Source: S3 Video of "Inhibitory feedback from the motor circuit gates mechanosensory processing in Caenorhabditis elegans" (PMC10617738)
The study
The authors track many freely crawling young adult C. elegans on agarose plates, shine light on individual animals according to their current behaviour, and ask how that behaviour affects responses to activating touch neurons or other neurons.

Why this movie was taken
It is an example of one worm stimulated at the onset of a turn, with delivery triggered automatically (closed loop) by turn detection. Strain AML67 expresses the red-light-activated channel Chrimson in the six gentle-touch neurons (mec-4 promoter). Single panel: the worm is pale on black. Green dot, head; green line, computed centerline; yellow line, path of a mid-body point over the past 10 s; red, area lit by red light. A text label at top left ("Forward" in the first and last frames) appears to give the behaviour; the paper does not explain it. Stimuli in this series lasted 3 s; detection-to-light latency was about 167 ms. No clock or scale bar is visible in the frames supplied; frame rate is not stated.

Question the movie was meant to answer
What does the worm do when its gentle-touch neurons are activated at the onset of a turn?

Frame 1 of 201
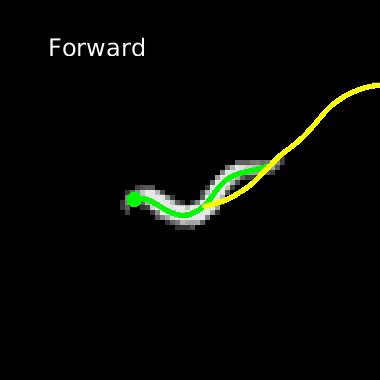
The worm is crawling forward, before any stimulus: no red light falls on it, its head leads away from the mid-body track, and that track runs back past the tail in a smooth wave, with no doubling back in the visible part that would mark a recent reversal. The shallow S-shaped body fits a dorsoventral bending wave. From other work, such waves pass from head to tail during forward crawling as B-type motor neurons, driven largely by AVB interneurons, alternately contract dorsal and ventral muscle; A-type motor neurons and AVA drive reversal.

The six gentle-touch neurons normally sense light touch through MEC-4 channels. Anterior cells (ALML, ALMR, AVM) favour backing up; posterior PLM cells favour acceleration, and PVM contributes little. Here Chrimson would depolarise all six under red light, bypassing mechanical transduction and delivering mixed anterior and posterior signals, which in forward-moving worms often evoke reversal.

The experiment asks whether that same sensory drive still reaches the reversal circuit when the worm has begun a turn, a deep bend that reorients it. The present bends are too shallow for a turn, so this frame supplies the baseline. Neural activity itself is not imaged; only posture and movement report it.

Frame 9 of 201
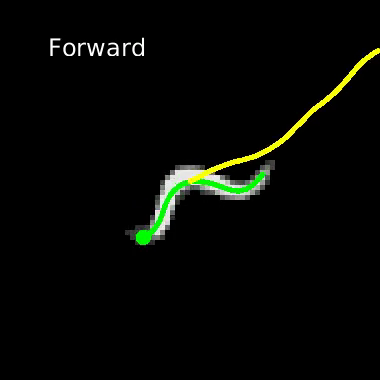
The worm is still crawling forward, and over this interval it passes about half a bending cycle down its body. The head first swings to one side, forming a bend of close to a right angle behind it. That bend then travels back to the mid-body, while the opposite bend, at mid-body earlier, reaches the tail region. By now the nose is curling back to the other side, starting the next half-wave.

Head motor neurons such as SMD and RMD probably drive these swings. From other work, B-type motor neurons sense the bend in the segment just ahead and contract muscle on the same side, so each bend is relayed tailward and pushes the animal forward.

The bend is deeper than the earlier ones, but it has not locked the head toward the tail as in an omega turn, and the mid-body track extends without doubling back. No red light has come on, so the touch neurons remain unstimulated and this is still baseline.

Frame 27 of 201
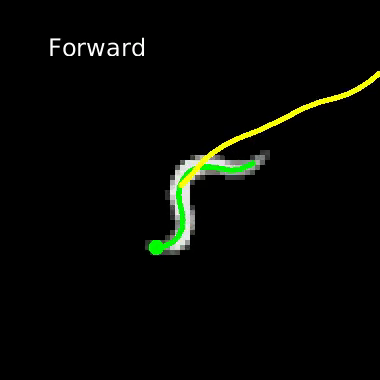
The worm keeps crawling forward and completes about one full bending cycle, so its posture nearly repeats: the nose is again curling to one side while the opposite deep bend sits near mid-body. In between, the head first swings to one side, then across to the other, forming a bend that briefly carries the nose past a right angle. That bend then moves tailward and the head swings back. This release argues for a large forward-crawling bend, not the sustained head-to-tail curl of an omega turn.

The two half-waves are unequal: the bend on the second side is deeper, and the mid-body track is steepening toward that side. The head circuit is probably biased, with neck muscle contracting longer or harder on one side; from other work, SMD and RIV neurons can bias head bending this way. This is gradual steering, with no doubling back.

The touch neurons are still unlit, so this rhythm and bias are spontaneous.

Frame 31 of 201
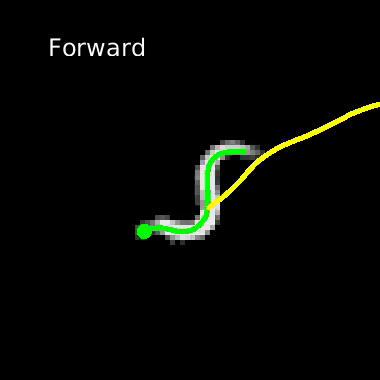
The worm is still crawling forward, and it advances the same travelling wave by roughly a quarter of a cycle. The head swing that was just beginning develops into a bend of about a right angle, which moves back to lie just ahead of mid-body while the older, opposite bend moves into the posterior third. In the last step the nose levels off, as if the head muscles are already handing over to the next swing.

The two bends are now about equally deep, and the mid-body track has stopped steepening. This weakens my earlier suggestion of a sustained head bias: the deeper bend may have been one strong half-cycle, now partly offset by its opposite.

The rear half lies outside the mid-body track, so the body probably slips sideways somewhat as it pushes on the agarose, although track smoothing could add to this.

No red light has appeared, and neither a turn nor a reversal has begun, so this remains unstimulated baseline.

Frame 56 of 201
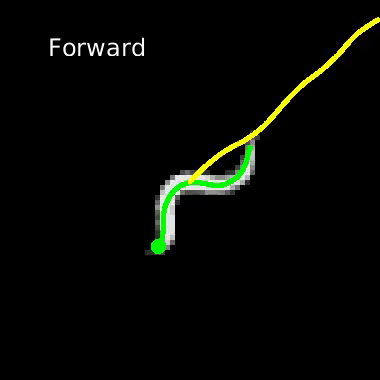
The worm keeps up steady forward crawling, sending about one and a half further bending cycles down its body. The head swings to one side, across to the other and back to the first, and each bend of roughly a right angle travels tailward before the next swing replaces it. The nose now just begins to curl toward the second side again. One cycle takes about 16 frames, as before, so the rhythm generator is running steadily.

From other work, GABAergic D-type motor neurons relax muscle opposite each contracting stretch, sharpening this dorsoventral alternation, which is probably also at work here.

The mid-body track now holds a nearly straight overall course, with only small undulations. The earlier steering therefore looks like a brief correction: the new heading persists while successive opposite bends largely cancel. No bend is held or deepened into a turn, and no red light appears, so the touch neurons remain unstimulated.

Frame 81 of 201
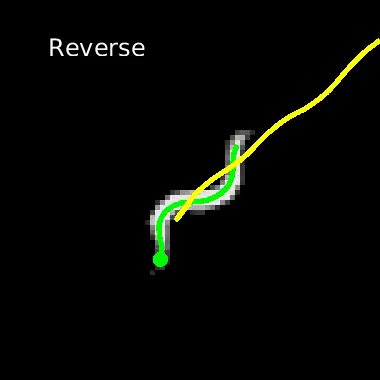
The worm has stopped crawling forward and begun to back up, with no red light on it, so the reversal is spontaneous and not a response to the touch neurons. It first passes one more half-wave at the usual pace. The wave then slows: an anterior bend that should have swept through mid-body within a few frames barely advances, and only the nose makes a small swing.

In the last step the wave runs the other way. Both large bends shift toward the head, the tail leads, and the mid-body has retreated along its path, leaving the tip of its track ahead of it.

Forward drive from AVB and the B-type motor neurons probably waned while AVA and the A-type motor neurons took over; the trigger cannot be seen. From other work, spontaneous reversals often end in a deep omega turn, so this may lead to the turn that triggers the light. No such turn has begun yet.

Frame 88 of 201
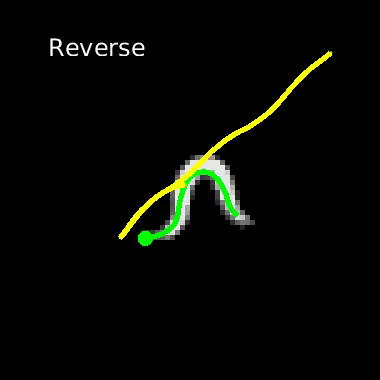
The worm sustains its reversal, and its tail now generates the rhythm. The tail curls to one side, and that bend grows deeper as it travels forward to just behind mid-body, while the older posterior bend moves up behind the head and the original anterior bend unwinds through the nose. The tail tip then begins curling the other way. This half-cycle takes about seven frames, close to or slightly faster than the forward pace, and the head has now backed behind the tip of the mid-body track.

From other work, A-type motor neurons can oscillate by themselves, and AVA drive engages them for backing, so the tail units probably start each wave here. The nose follows without independent swings; tyramine from RIM, which suppresses head movements during reversals, may contribute.

The deepest bend nearly folds the rear half back, but it began at the tail and keeps moving headward, so it is a reversal wave, not a head-led turn. The touch neurons remain unlit.

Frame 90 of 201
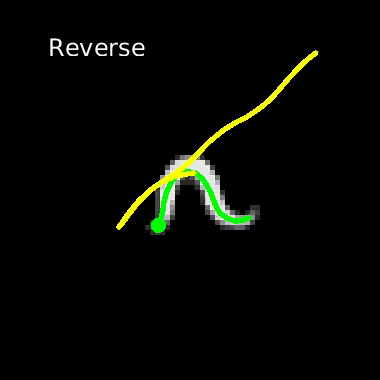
The worm continues its spontaneous reversal, with a fresh half-wave starting at the tail. The tail tip, just beginning to curl last time, swings over into a clear bend opposite to the deep one. The deep bend meanwhile passes headward across the mid-body, and the small bend behind the head unwinds almost completely. That order, tail first and nose last, supports the tail-led rhythm inferred earlier and suggests that drive to the A-type motor neurons is still strong.

The mid-body backs up beside its forward path instead of retracing it, so the body probably slips sideways on the agarose as this large bend passes.

The anterior body is now nearly straight to the head, with no new curl of the kind that would open an omega turn. From other work, reversals often end when AVA drive falls and head-bending neurons such as SMDV and RIV become active; nothing in the posture yet shows that handover. The touch neurons remain unlit.

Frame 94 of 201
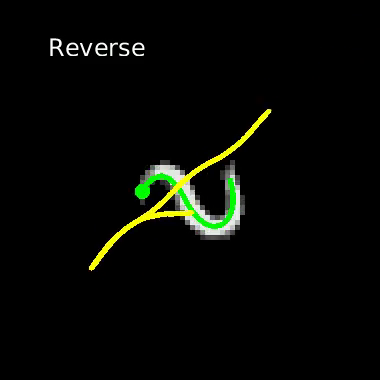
The worm is still backing up on its own, and the half-wave that had just started at the tail has become a strong, propagating bend. The tail swings round until the rear third forms a U, and the apex of that bend moves headward. The older, opposite bend meanwhile passes from just ahead of mid-body to the neck, and the nose is drawn back and round with it. Both bends move in the same direction, so A-type motor neurons are probably still strongly driven by AVA, with the posterior body leading.

The mid-body now moves clearly away from its forward path on a new, fairly straight line. That weakens sideways slip as the main explanation; the large tail bends are probably also steering the reversal.

The neck bend came from farther back and has not deepened, so it is the outgoing reversal wave and not a turn. No red light has come on, so the touch neurons remain unstimulated.

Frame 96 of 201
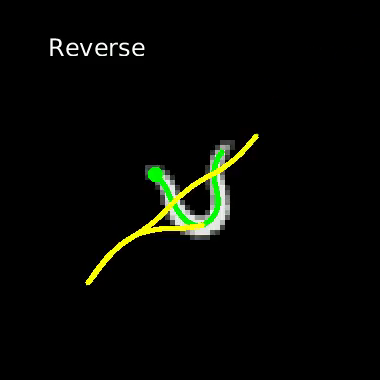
The worm is still reversing spontaneously, and the tail-led wave advances by about a quarter of a cycle. The deep U-shaped bend moves from the rear third to mid-body, while the older neck bend runs forward and unwinds through the nose, leaving the head nearly straight. The tail tip meanwhile starts to bend the opposite way, about eight frames after the previous tail curl began. That regular alternation suggests the A-type motor neurons are still cycling under steady AVA drive, and the mid-body keeps backing along its new line without a stall.

Head and tail now lie on the same side of a U, which resembles the opening of an omega turn. The difference is origin: this bend came from the tail, and the head contributes no curl of its own. It could still become the starting posture for a turn if the neck muscles on its inner side contract next. No red light falls on the worm, so the touch neurons remain unstimulated.

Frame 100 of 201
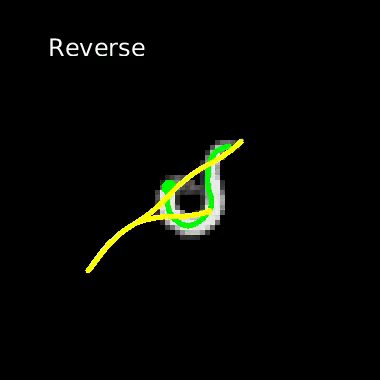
The worm is now running its backward crawl down and starting a head-led turn. The tail swings out early in the interval, then stalls, and the mid-body's retreat slows almost to nothing. Meanwhile the neck and nose curl steadily inward, on the same side as the existing U, until the faint nose tip points across toward the rear half. The dim tip extends beyond the marked head, so the traced centerline underestimates this curl.

AVA drive to the A-type motor neurons is probably falling while head-bending neurons such as SMDV and RIV contract the inner neck muscles. From other work, such omega turns usually bend ventrally, though this movie cannot show which side is ventral. The tail-derived U is still moving headward and may account for part of the curl, but the nose bends ahead of it as the tail rhythm pauses, which favours active head bending.

This fits the starting posture suggested earlier. No red light has appeared, so the touch neurons have not triggered this turn.

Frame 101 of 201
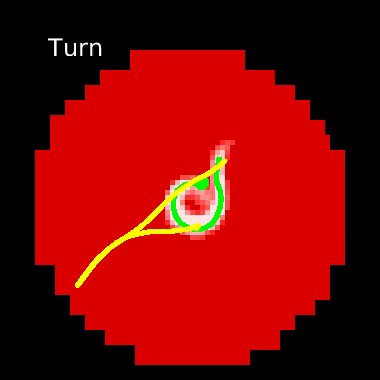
The touch neurons now receive their stimulus: red light covers the whole worm just as its head-led turn closes into an omega-shaped loop. The head marker now lies beside the rear half, though some of its jump comes from the centerline finally following the curled nose, dim in the previous frame. The hooked tail has meanwhile straightened, and the mid-body track barely extends, so the backward rhythm has not resumed. SMDV and RIV probably hold the inner neck muscles contracted.

Because turn detection triggers the light, this bend is the cause of the stimulus and not a response to it. Chrimson should now pass cations into all six touch neurons and depolarise them, sending signals toward AVD and AVA as well as the forward circuit.

If that drive takes over, the worm should stop curling and back up tail first; if turning circuitry blocks it, the head should slide on past the tail and forward crawling should follow. This single frame is too early to tell.

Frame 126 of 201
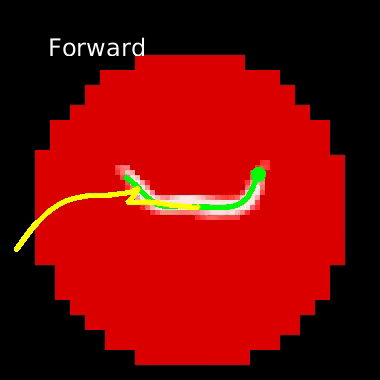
The worm completes its turn and resumes forward crawling while still under red light, so touch-neuron stimulation has not evoked a visible reversal. The loop tightens until the nose runs along the inside of the rear body, then the head crosses over the tail and leads the body out. An opposite bend forms behind the head as the rear curl unwinds; the front half then runs nearly straight with only shallow head swings, until a new swing nears a right angle. The small zigzag in the mid-body track coincides with coiling and exit, without tail-led backing. The new heading is turned by about 140° from the pre-reversal one.

This matches the second outcome proposed earlier. Turning neurons such as RIV, SMB and SAA probably inhibit the reversal pathway, keeping touch input from recruiting AVA, while AVB and the B-type neurons regain control. Weak Chrimson activation could also contribute. PLM input favouring forward movement is less likely, because lighting the tail of this strain did not increase sprinting in earlier work (PMC8827482). The failure to reverse after uncurling may reflect lingering inhibition or adaptation to sustained light; one worm cannot distinguish these.

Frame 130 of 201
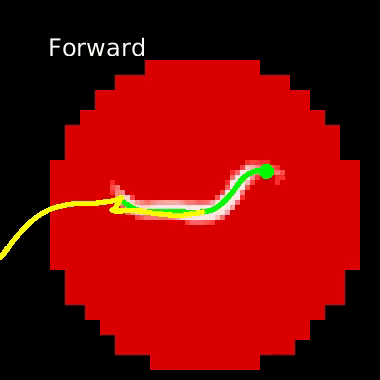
The worm keeps crawling forward with its touch neurons still under red light, passing roughly another quarter-cycle of its wave down the body. The right-angle bend behind the head relaxes and moves toward mid-body, while the head swings across and the nose begins to curl to the other side. The mid-body advances and the tail is drawn in behind it. A quarter-cycle in four frames is close to the pre-stimulus pace, so the light is neither stalling the forward rhythm nor obviously speeding it up.

From other work, anterior touch recruits AVA for backing and RIM, whose tyramine suppresses head swings. Both the continuing swing and the tailward wave argue that this pathway is not strongly engaged, and that AVB and the B-type motor neurons remain in control.

The turn is over, so turning-circuit inhibition now would have to be a lingering effect. Adaptation or weak touch-neuron activation could also explain it.

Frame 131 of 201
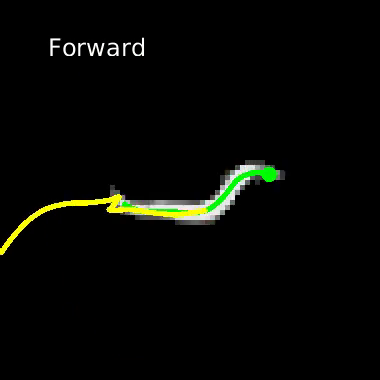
The touch neurons have just lost their stimulus, and the worm simply keeps crawling forward. The red light is off across the whole animal, 30 frames after it came on. The mid-body track, said to show the past 10 s, holds 60 frames of movement, so the movie probably runs at 6 frames per second and the light lasted about 5 s; a 3 s stimulus would instead need 10 frames per second. At 6, the earlier 16-frame bending cycle is about 2.7 s, and the 167 ms latency places turn detection one frame before the light, while the head was already curling in.

Chrimson should close within tens of milliseconds, letting the touch neurons repolarise, although calcium and downstream signals may outlast the light. Over this step the mid-body advances slightly and the bend there edges tailward, so AVB and B-type drive probably continues. The nose looks a little straighter, too small a change to call an off-response.

The full stimulus has thus passed without a visible reversal. Whether a delayed one follows remains open, and one worm cannot separate turning-circuit inhibition from weak activation or chance.

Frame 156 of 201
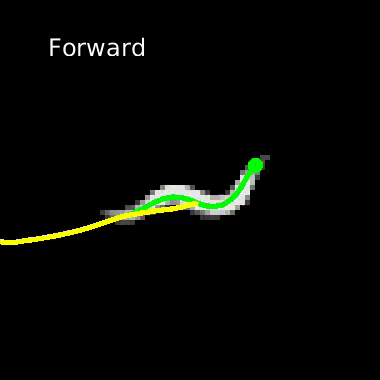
The worm keeps crawling forward for 25 frames (probably about 4 s) after the light goes off, with no delayed reversal. It passes nearly two full bending cycles, each starting with a head swing and travelling to the tail, while the mid-body advances along a gently curving track without doubling back. AVB and the B-type motor neurons therefore probably remain in control, and any touch-neuron activity outlasting the light is not recruiting AVA enough to reverse the worm.

The rhythm has quickened: posture repeats about every 13 frames, against about 16 before the reversal, and most bends are shallower. Stronger forward drive could explain this, and ordinary post-turn arousal could supply it. Lingering PLM input is possible but less likely, since tail illumination of this strain slightly reduced sprints in earlier work (PMC8827482). Without an unstimulated turn from this worm, the two cannot be separated.

The last head swing is deeper, but it still looks like a forward-crawling bend.

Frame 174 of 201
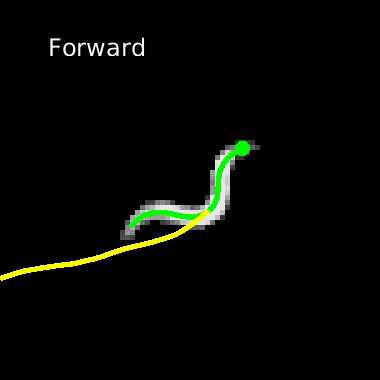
The worm keeps crawling forward, completing a little more than one bending cycle and starting to steer. After the deep head bend passes back through mid-body, the head swings across to the other side, then returns in a sharper bend of about a right angle. That bend is moving tailward by the end, as the nose levels off.

The two half-waves are unequal, and the mid-body track curves toward the deeper side. Head motor neurons such as SMD probably contract neck muscle harder on that side, with B-type neurons relaying the bend backward. Because the bend is released, this is gradual steering and not a second omega turn.

Similar postures recur after about 15 frames, between the 13 just after the light and the 16 before the reversal, so the post-turn quickening may be fading, although the difference is small. Any arousal or lingering PLM drive was probably brief.

Forty-three frames after the light went off, probably about 7 s, no delayed reversal has appeared.

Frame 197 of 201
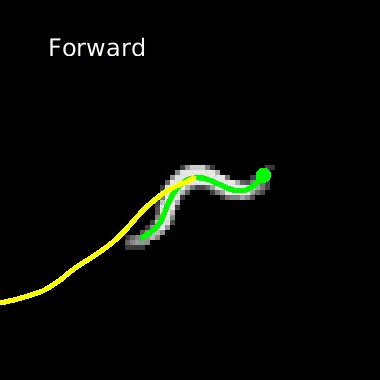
The worm keeps crawling forward, passing about one and a half bending cycles from head to tail. The deep mid-body bend travels out through the tail, the head swings across and back, and each new bend follows it without the mid-body retreating. AVB and the B-type motor neurons probably keep control.

The steering toward the first side continues at first, then eases. The next head swing to the other side is the deeper one, and the mid-body track begins to flatten, as if SMD-driven head bias has reversed, although part of that flattening is ordinary undulation.

Similar postures still recur after about 15 frames, within a frame of the pre-reversal pace, and the bends are nearly as deep as before the reversal. The quickening seen just after the light has therefore largely faded.

About 11 s after light-off, at the probable 6 frames per second, no reversal has followed. In this animal, touch-neuron activation at turn onset did not visibly interrupt the turn or the forward run after it. That fits turning circuitry blocking touch input to AVA, but one trial cannot exclude weak activation or chance.

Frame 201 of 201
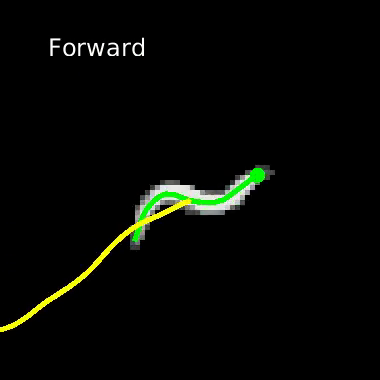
The worm ends the movie still crawling forward, advancing its wave by roughly a quarter of a cycle. The newest bend moves back from the neck to just ahead of mid-body, the deeper opposite bend passes from mid-body into the posterior body, and the old tail bend runs out through the tail tip. The nose then levels off, as if head motor neurons are handing over to the opposite swing. B-type motor neurons under AVB drive probably still relay each bend.

The mid-body continues along the flatter course noted earlier. The flattening fits the deep bend passing through, so it is still too brief to prove a lasting change of heading.

Seventy frames after light-off, probably nearly 12 s, no reversal has occurred. For this worm, touch-neuron activation at turn onset was followed by a completed turn and a sustained forward run. Turning-circuit inhibition of the reversal pathway would explain that. From other work on many animals of this strain, light at turn onset evokes reversals less often than light during forward crawling (PMC8827482), so this worm follows the usual pattern; one trial cannot show the cause.

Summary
Times assume 6 frames per second, because the mid-body track, said to cover 10 s, holds 60 frames of movement. The 30 lit frames then last about 5 s; if the light really lasted 3 s, all times shrink by two fifths.

For roughly the first 12 s the worm crawls forward, passing bends from head to tail about every 2.7 s (16 frames); from other work, AVB interneurons and B-type motor neurons drive this. By frame 81 (13 s) it reverses without any light. The wave now starts at the tail, as expected when AVA and A-type motor neurons take over. Near frame 100 (16.5 s) the tail stalls and the head curls inward, probably driven by neurons such as SMDV and RIV. This turn triggers red light at frame 101 (17 s), which should depolarise all six touch neurons through Chrimson. The worm closes its loop, its head crosses over its tail, and it is crawling forward by frame 126 (21 s), on a heading about 140° from its pre-reversal one. Light ends by frame 131 (22 s), and forward crawling continues to 33 s. Neural activity is not imaged, so circuit roles are inferred.

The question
When its touch neurons are lit at turn onset, this worm completes the turn and crawls forward; it does not reverse. The movie answers clearly for this animal, but only partly as a general rule. Frames 100 and 101 show the turn beginning before the light, and frames 126 and 130 show exit and forward crawling under light. Frames 131 to 201 show no delayed reversal for about 12 s. The reversal at frames 81–96 precedes the light, so it is not a response, but it shows that this worm can back up. In companion movies, one worm lit while crawling forward did reverse, late in the light; one with AVA activated at turn onset aborted its turn within about six frames; and one with RIV, SMB and SAA inhibited during touch-neuron activation did so within about four. Together these fit turning circuitry blocking touch input upstream of AVA, and many trials of this strain show fewer reversals to light at turn onset than during forward crawling (PMC8827482). In this single trial, weak Chrimson activation or chance would fit too: that study mixed strong and very dim light at random, and the frames do not say which was used.

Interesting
First, the tail-led reversal bends are large, and the mid-body leaves its forward path (frames 94–96). The last bend forms a U on the side to which the head then curls. Reversal phase might bias turn direction, or ventral bias might set both. Confidence is low; compare the final reversal bend with turn side across many worms of known dorsoventral orientation, then perturb A-type neurons.

Second, bending quickens and becomes shallower after the light, from about 16 to 13 frames per cycle, then returns to about 15 (2.7, 2.2 and 2.5 s). Post-turn arousal could explain this; lingering PLM drive is less likely, since tail light slightly reduced sprints in this strain (PMC8827482). The change is moderately certain, its cause unknown; compare unlit turns, lit turns without retinal, and PLM-only activation.

Third, the worm stays forward under light after uncurling (frames 126–130). Turn-related inhibition may outlast the posture, or touch responses may adapt. Confidence is low; start stimuli at varied delays after turn exit, while imaging AVA and touch-neuron calcium.

